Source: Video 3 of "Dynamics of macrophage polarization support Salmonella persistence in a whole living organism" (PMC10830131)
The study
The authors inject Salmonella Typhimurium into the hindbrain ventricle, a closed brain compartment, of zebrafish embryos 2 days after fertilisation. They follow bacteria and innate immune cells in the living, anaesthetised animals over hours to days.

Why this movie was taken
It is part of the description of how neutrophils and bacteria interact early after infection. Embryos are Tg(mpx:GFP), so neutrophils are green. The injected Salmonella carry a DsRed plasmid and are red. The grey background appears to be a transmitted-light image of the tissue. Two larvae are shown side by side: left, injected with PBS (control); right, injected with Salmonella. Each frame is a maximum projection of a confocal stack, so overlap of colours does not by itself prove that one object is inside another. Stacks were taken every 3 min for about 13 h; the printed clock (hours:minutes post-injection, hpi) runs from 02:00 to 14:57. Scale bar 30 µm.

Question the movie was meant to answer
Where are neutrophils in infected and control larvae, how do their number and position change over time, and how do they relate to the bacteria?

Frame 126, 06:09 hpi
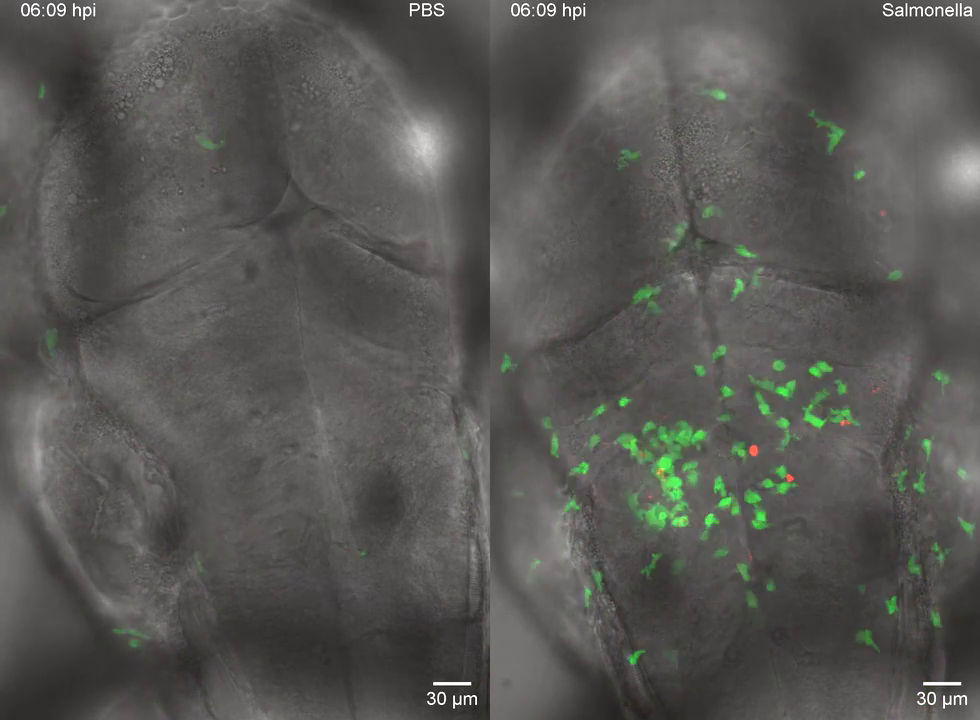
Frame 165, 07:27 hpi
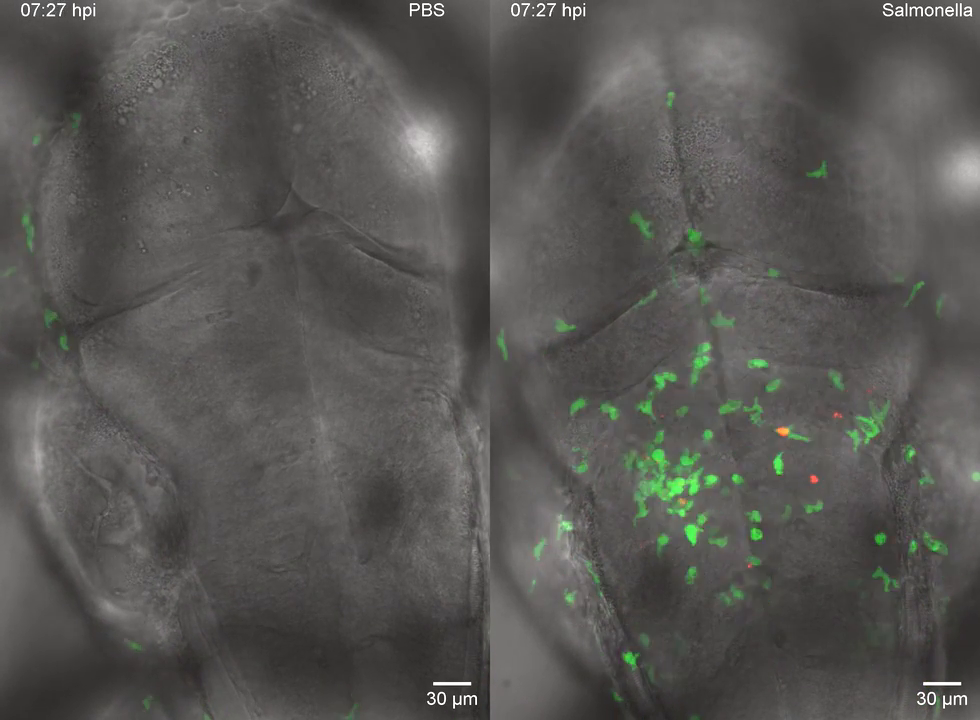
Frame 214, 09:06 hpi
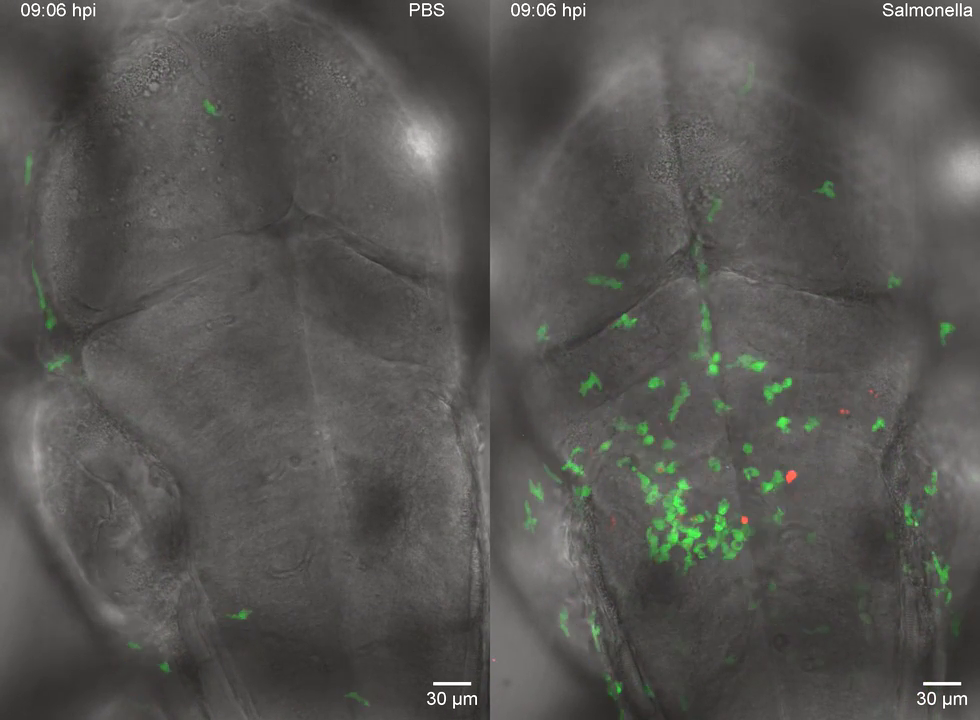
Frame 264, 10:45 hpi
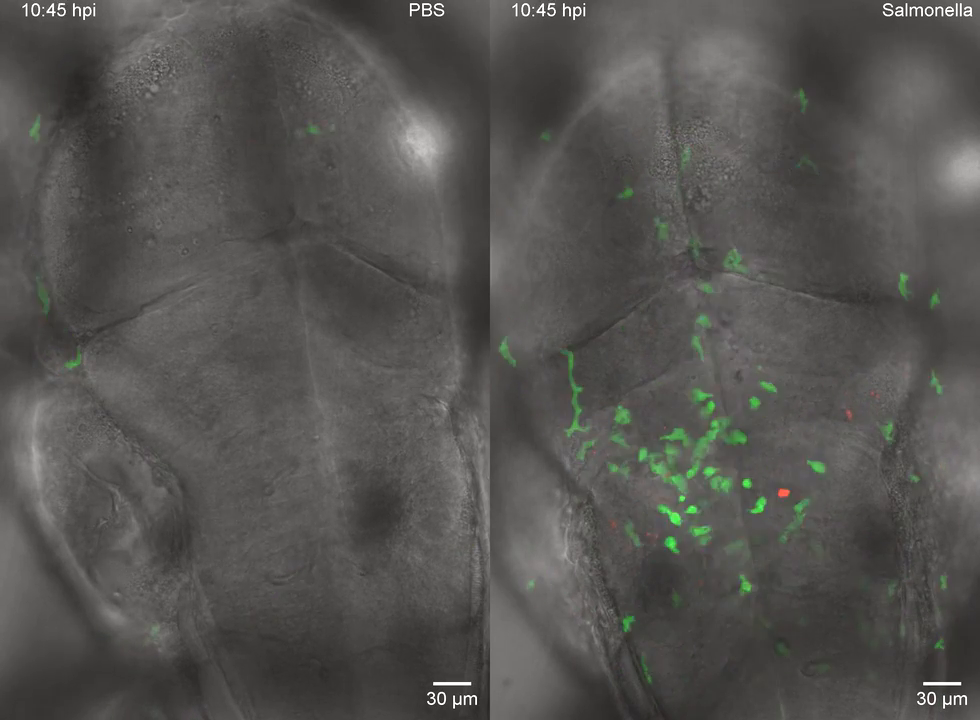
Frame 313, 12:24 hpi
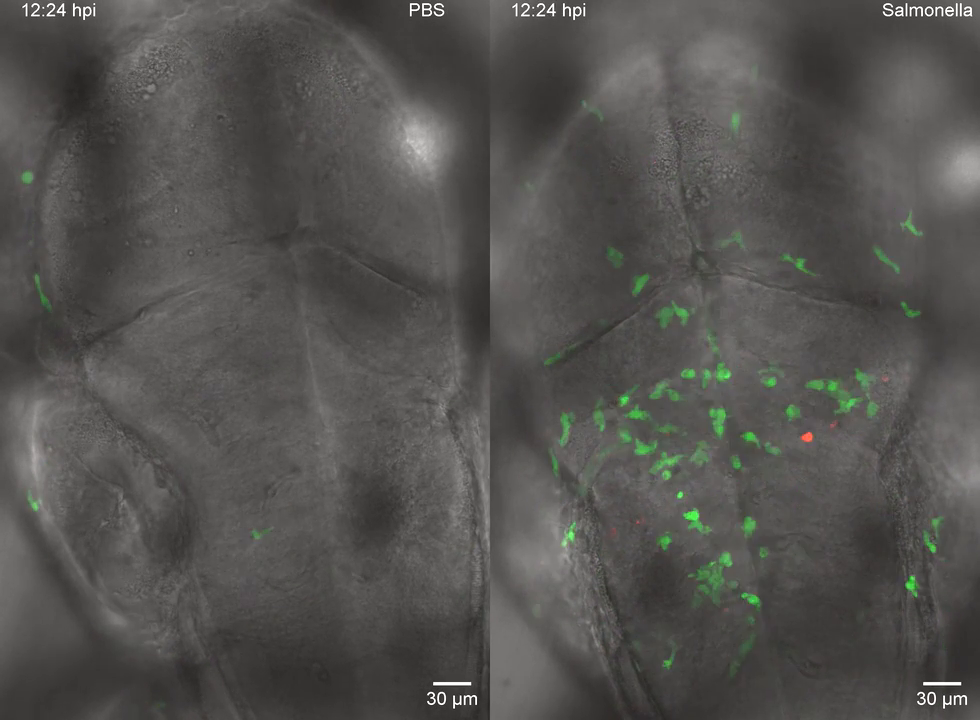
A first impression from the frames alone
A compact bacterial carrier enters the swarm and its load then breaks up, while a similar clump outside the swarm stays intact. Seen: the smaller clump is compact at 08:15, reaches the swarm edge by 09:06 and lies among neutrophils at 09:24. It appears as two spots at 09:45, one small spot at 10:06-10:30, and is nearly gone by 10:45-10:51. The larger clump, which stays outside dense swarms, remains bright and compact to 14:57. Inference: the swarm may attract an infected cell, probably a macrophage, then lyse it, strip it of bacteria or take them over. The carrier could equally die for its own reasons and so help sustain the swarm. Two clumps with different fates suggest a link with swarm entry but cannot prove one.

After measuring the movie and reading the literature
Bacterial clump fades among neutrophils; breakup not shown
In one infected fish, one small clump of Salmonella moved into a neutrophil crowd and faded from view within about 15 minutes, but its apparent second piece was already visible beforehand and other clumps dimmed and recovered, so the film cannot show that the crowd broke it up.

What cannot be tested comes first: clump depth, the carrier's cell type, its death, and repetition. The movie is a projection of one infected larva, and 0 of 3 other movies opened combine neutrophils, trackable clumps and fast sampling.

What is seen is one event in one larva. A small bacterial clump stays on the right of the ventricle for hours at steady brightness (median 8,066, 56 timepoints), then moves left and backward into a loose neutrophil group. Nearby green signal rises from a median 343 to 822. In about 15 minutes its red signal falls from 5,916 to 1,287 and it never clearly returns.

The break-up is not shown. The supposed second half is visible from frame 226, while the clump still measures about 4,900-6,900, and it brightens without a matching loss. Faint foci were in the area from frame 178. An earlier split is not excluded. The later spots belong to the second object or a neighbour; a spot on its faint trail re-brightens to 3,832 at frame 271, though identity across the gap is inferred.

The contrast with the larger clump is weaker than reported. That clump lasts to the end, but loses half its signal at frame 234 and recovers by frame 244. The small clump also dipped and recovered at frames 211-216. Dimming in these projections does not by itself mean destruction.

Swarm contact is a poor but not useless predictor. Both carriers that entered clusters were eventually lost (2 of 2), against 1 of 2 objects outside. Yet the left carrier was tracked for about 3.9 h in denser neutrophil surroundings without lasting loss. It became several dim foci only when the cluster was tightest, where crowding spoils measurement. The peripheral cluster that declined had neutrophils nearby during its main fall, so it is no clean control.

I prefer several carriers moving in depth (about 50%). Against this: the small clump does not clearly return or blur, the larger clump's dip ends earlier, static spots and sharpness are unchanged, and position does not predict brightness. Real loss has about 40%, with the swarm as cause about 12%.

The source passages and Figures 3, 4 and 9-supplement 1 do not report the event. The nearest opened paper describes dying pioneer neutrophils in zebrafish wound swarms, not bacterial carriers. The original z-stacks would settle the matter.

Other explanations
1. Real loss of M's load (carrier death, digestion, uptake by neutrophils), about 40% in total, including rival 2. For: fast fade with no clear return, after a roughly 25% loss following entry; red-green contacts at frames 217-238. Against: no new fragments seen as M fades and no lasting yellow neutrophil.

2. Swarm entry causes that loss (subset of 1), about 12%. For: 2 of 2 carriers that entered clusters were eventually lost; P becomes two or more dim foci and is lost as a compact spot at frames 183-196, when the cluster is tightest. Against: P was tracked at 73 of about 79 timepoints over frames 60-178 (about 3.9 h) in denser neutrophil surroundings (green median 1,476, max 2,532, against 822 for M in the swarm) without a lasting fall: successive medians 7,098, 5,182, 3,870, 4,932, 5,593, 5,734. Neutrophils near M were thinning as it faded, 822 to 527.
The peripheral cluster is a mixed control. It fell 6,202 to 3,440 by frame 166 with moderate green nearby (327-728), and only the later fall, 3,440 to 1,544, had mostly little green. It does not cleanly show loss without neutrophils.

3. M split into S before frame 225, about 10%. M dips at frames 210-213 and 217 but recovers, and foci already existed on the left.

4. Bleaching, drift or display change: unlikely for a 15-min fade; static spot and sharpness are steady at frames 205-271. Slow bleaching could add to the peripheral decline, and display saturation could hide change in L.

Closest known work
Nearest opened: PMC8298094 (passages): zebrafish wound swarms form round a pioneer neutrophil that releases chromatin and fragments. Same: zebrafish, mpx:GFP, cell break-up linked to swarms. Differs: sterile wound, and the dying cell is a neutrophil, not a bacterial carrier.
PMC7372224 (opened): neutrophil swarms restrict Pseudomonas at wounds via Cx43. Differs: wound, no carrier followed.
PMC6746390 (opened): live imaging of conidia passing from neutrophils to macrophages; the reverse was looked for and not seen. Differs: fungi, no swarm.
PMC12830592 (opened at keyword passages; abstract): programmed cell death in Salmonella-infected zebrafish; the passages found do not address swarm-linked carrier loss.
PMC8764451 (not opened; abstract opening): Salmonella boosts LTB4 synthesis in human neutrophils in vitro.
In the titles and openings of checks I found no paper following a Salmonella carrier into a swarm and its break-up. What would be left as new is that event, and this movie does not establish it.

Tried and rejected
Frame duplication as the cause: duplicates exist but do not create the fade. Whole-field defocus or fast bleaching: static spot and sharpness are stable. A defocus signature (broader, dimmer spot): not clearly found in M or L. L brightness against neighbouring neutrophils: no relation (rho -0.07). L brightness against position: no overall relation (rho -0.10).
Trackers failed in places: a check lost M, a check's S-back track, a check's L at frame 234 and a check's P-forward track jumped to another spot; those stretches were not used. P is a nearest-spot track and could include swaps.
Corrected on review: the peripheral cluster is not a clean neutrophil-free control, and L's dimness at y≥500 is largely the dips themselves.

